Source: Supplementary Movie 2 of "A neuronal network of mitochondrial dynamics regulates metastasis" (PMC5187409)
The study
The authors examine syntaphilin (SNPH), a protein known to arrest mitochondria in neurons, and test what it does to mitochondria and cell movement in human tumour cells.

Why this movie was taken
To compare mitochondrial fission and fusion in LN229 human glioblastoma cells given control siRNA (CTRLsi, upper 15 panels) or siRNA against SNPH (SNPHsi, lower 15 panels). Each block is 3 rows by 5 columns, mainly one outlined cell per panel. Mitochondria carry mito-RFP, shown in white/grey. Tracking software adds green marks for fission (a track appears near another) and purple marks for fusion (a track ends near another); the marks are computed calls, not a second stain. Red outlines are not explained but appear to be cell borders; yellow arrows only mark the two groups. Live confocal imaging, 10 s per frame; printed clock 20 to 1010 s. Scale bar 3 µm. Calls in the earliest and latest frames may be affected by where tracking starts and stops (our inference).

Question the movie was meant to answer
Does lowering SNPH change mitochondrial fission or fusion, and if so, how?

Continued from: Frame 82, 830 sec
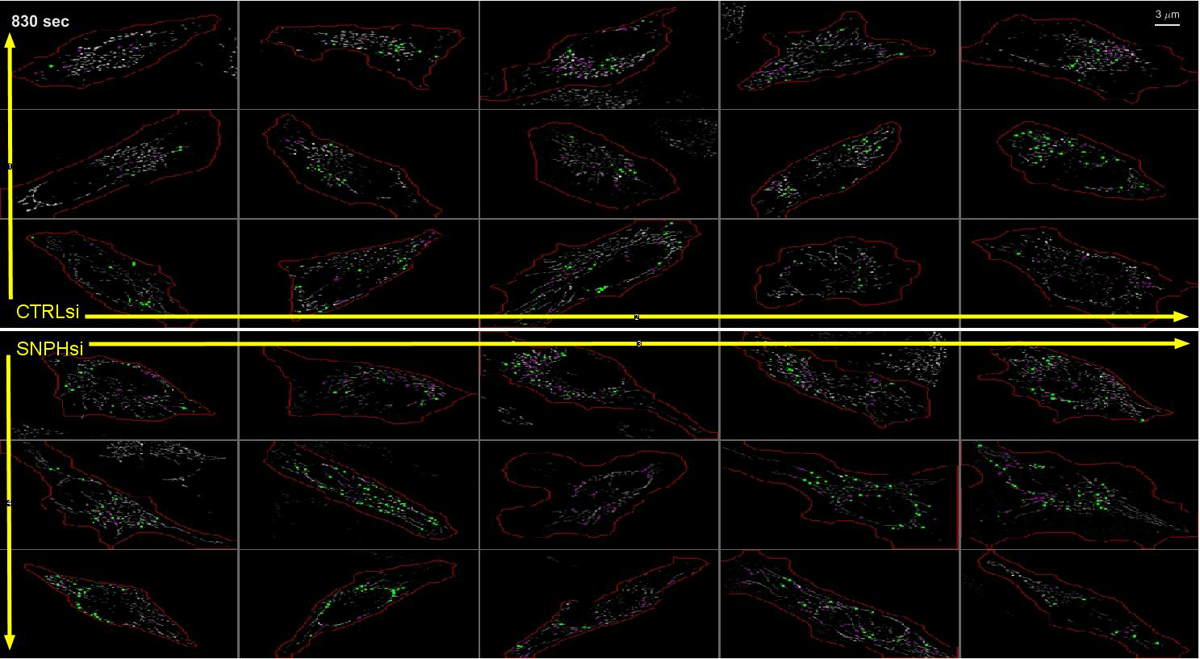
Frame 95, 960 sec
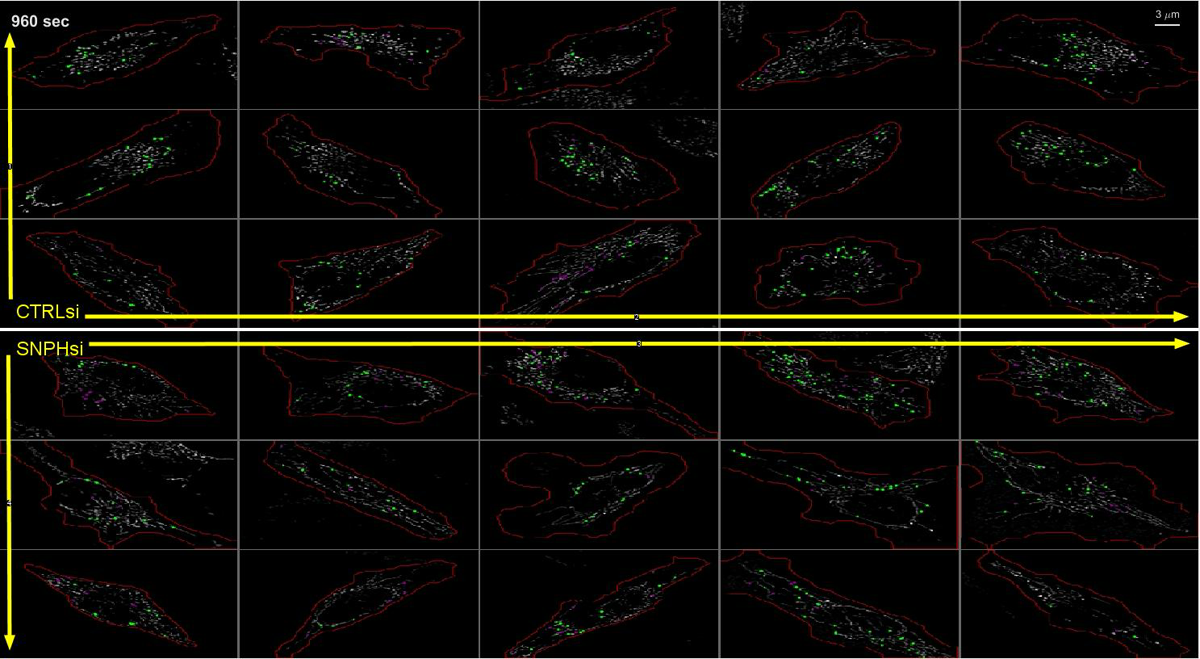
The gap between the groups is narrow at 960 s, because several controls gain fission clusters while some SNPH-depleted cells, including the narrow spindle-shaped one, quieten. The depleted cells had about twice the calls only 10 s earlier, so this is another fluctuation. Fission calls now outnumber fusion calls in most cells of both groups, and fusion calls have become scarcer in both, so this bias cannot be assigned to SNPH loss.

The long-tubule control gives another clear reversal: fission calls run along much of its mitochondrial band at 850 s, fusion calls cover much the same band at 870 s, and few remain at 880 s with the tubules intact, before a smaller fission burst at 890 s. The depleted cell with a small mitochondrial ring gains fission calls at 870 and 920 s, shows some fusion at 940 s, then fission again at 960 s, also without visible shortening. Repeated touching and parting is possible, but short broken and rejoined tracks remain the simpler reading.

The broad depleted cell is busy again with both calls through most of the interval, so its quietening at 570 s was temporary. Depleted cells still average about 1.5 times the control calls, consistent with faster, roughly balanced turnover, although both groups are called less often than in the first minutes.

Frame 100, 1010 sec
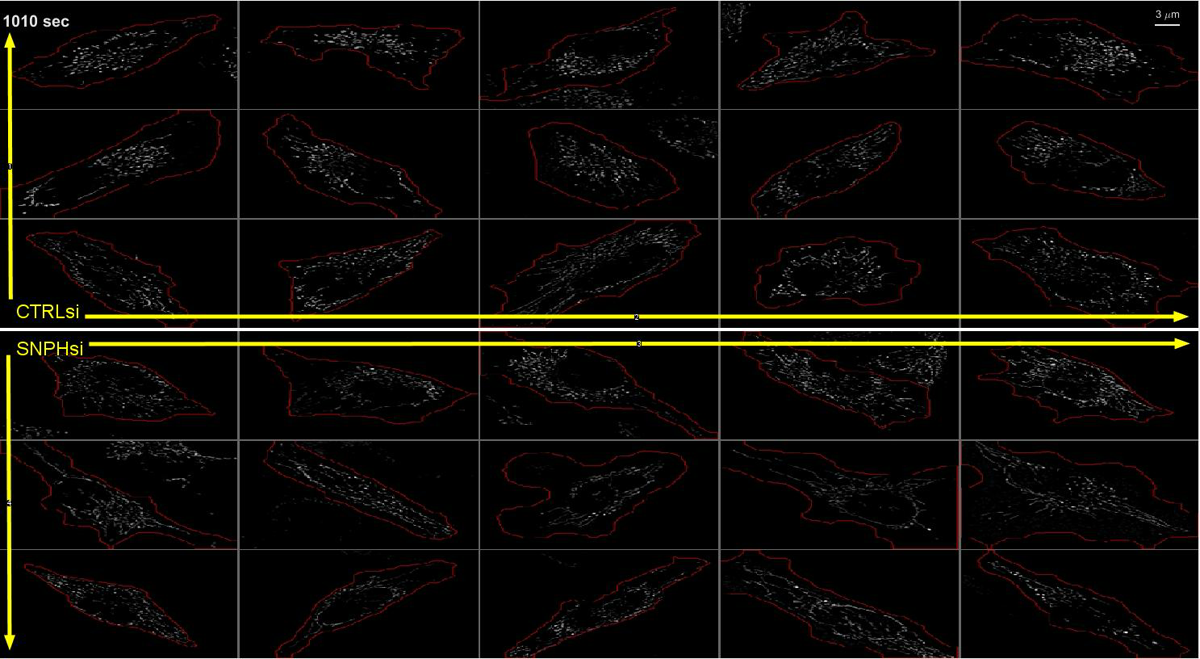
The mitochondria almost certainly do not stop dividing and fusing here; the calls stop because tracking runs out. Until 980 s depleted cells keep their usual shifting mix: the one with a small mitochondrial ring has fission calls at 970 s and loses most of them by 980 s, while several others carry both kinds. Controls stay active too, one with a fresh fission cluster at 980 s. Then fission calls disappear from both groups at 990 s, leaving about 40 fusion marks that are gone by 1000 s. Fission calls ending before fusion calls fits software that needs a new track to last about 20 s, probably the source of the repeated 20 s reversals.

Without the marks, mito-RFP shows a similar number and spacing of rods, dots and tubules in both groups, so crowding does not explain the depleted cells' excess. Across the movie they carried about 1.6 times the fission calls and 1.8 times the fusion calls; allowing for visible mitochondria, about 1.5 and 1.7 times. Removing the pairs in which fusion follows fission at the same spot after 20 s leaves the excess in place. This fits faster, roughly balanced turnover after SNPH loss, probably because less-anchored mitochondria meet and separate more often, although the movie does not test anchoring.

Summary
Glioblastoma cells keep remodelling their mitochondria by cutting (Drp1) and joining (mitofusins, OPA1), as known from other mammalian cells. Motors bring partners together along microtubules; in neuronal axons, SNPH binds mitochondria and microtubules and holds mitochondria still (PMC4930613). Here, mito-RFP shows rods, dots and tubules around the probable nucleus and along processes. The fusion-heavy calls at 20 s and fission-heavy calls at 30 s probably reflect tracking start. From 70 to 980 s, SNPH-depleted cells as a group carried more calls of both kinds in nearly every frame: per cell, about 9 fission and 7 fusion calls against 6 and 4 in controls. Calls declined in both groups, and the excess shrank from about twofold early to about 1.5-fold late, while mito-RFP did not dim in this rendering. Single-frame narrowing, as at 700 and 960 s, was fluctuation. Fission dominated at 750 s in both groups, and fusion calls followed in the depleted cells that had surged. Fission calls vanished at 990 s and fusion calls by 1000 s, almost certainly because tracking ended. Neither group showed clear net fragmentation or elongation, consistent with roughly balanced turnover, probably faster without SNPH.

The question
The movie largely answers it. Lowering SNPH raises both kinds of call, about 1.6-fold for fission and 1.8-fold for fusion (both clear across 15 cells per group, though individual cells overlap), rather than favouring one. Mitochondrial number and spacing are similar, and the excess per visible mitochondrion is still about 1.5- and 1.7-fold, so crowding is not the main cause. Many calls are not durable events: over 40% of fusion calls fall where a fission call stood 20 s earlier, against about 13% (controls) and 24% (depleted cells) 10 s to either side of that delay. Removing such pairs leaves the excess at 1.6- and 1.9-fold, so brief track breaks alone do not produce it. True rates remain uncertain: the calls are computed, my counts read marks from the rendered picture, and the start and end frames (20, 30 and 990–1010 s) should be excluded. The mitochondrial layout changes only slightly faster in depleted cells, not clearly beyond noise, so reduced anchoring is a likely mechanism that this movie does not establish.

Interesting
First, many mitochondria in one cell are called as dividing and then joining exactly 20 s later, as in the long-tubule control at 220–240, 350–370, 640–660 and 850–870 s, and the crescent-shaped depleted population at 750–770 s. A shortest accepted track of about three frames, with focus shifts splitting detections, is likeliest (fairly confident). Real split-and-rejoin is possible: in HeLa cells, fission followed by fusion is the commonest pair of events (PMC3359327). Image faster with a focus reference and labelled Drp1, and test whether the delay moves with the frame interval.

Second, depleted cells carry frequent calls while their layout persists. The branched cell appears in another movie of the study as long continuous tubules, so some calls may come from one tubule read as pieces, and others from freed mitochondria that kiss and run along shared microtubules (low to moderate confidence). Photoactivate matrix GFP in single mitochondria and measure content transfer, with SNPH re-expression as rescue.

Third, activity varies widely within each group: controls average about 6 to 16 calls per frame, and depleted cells about 3 to 29. Controls with more mitochondria tended to have more calls; residual SNPH or cell-cycle stage could also contribute. Stain the same cells for SNPH and a cell-cycle marker afterwards, and compare rates per mitochondrion.

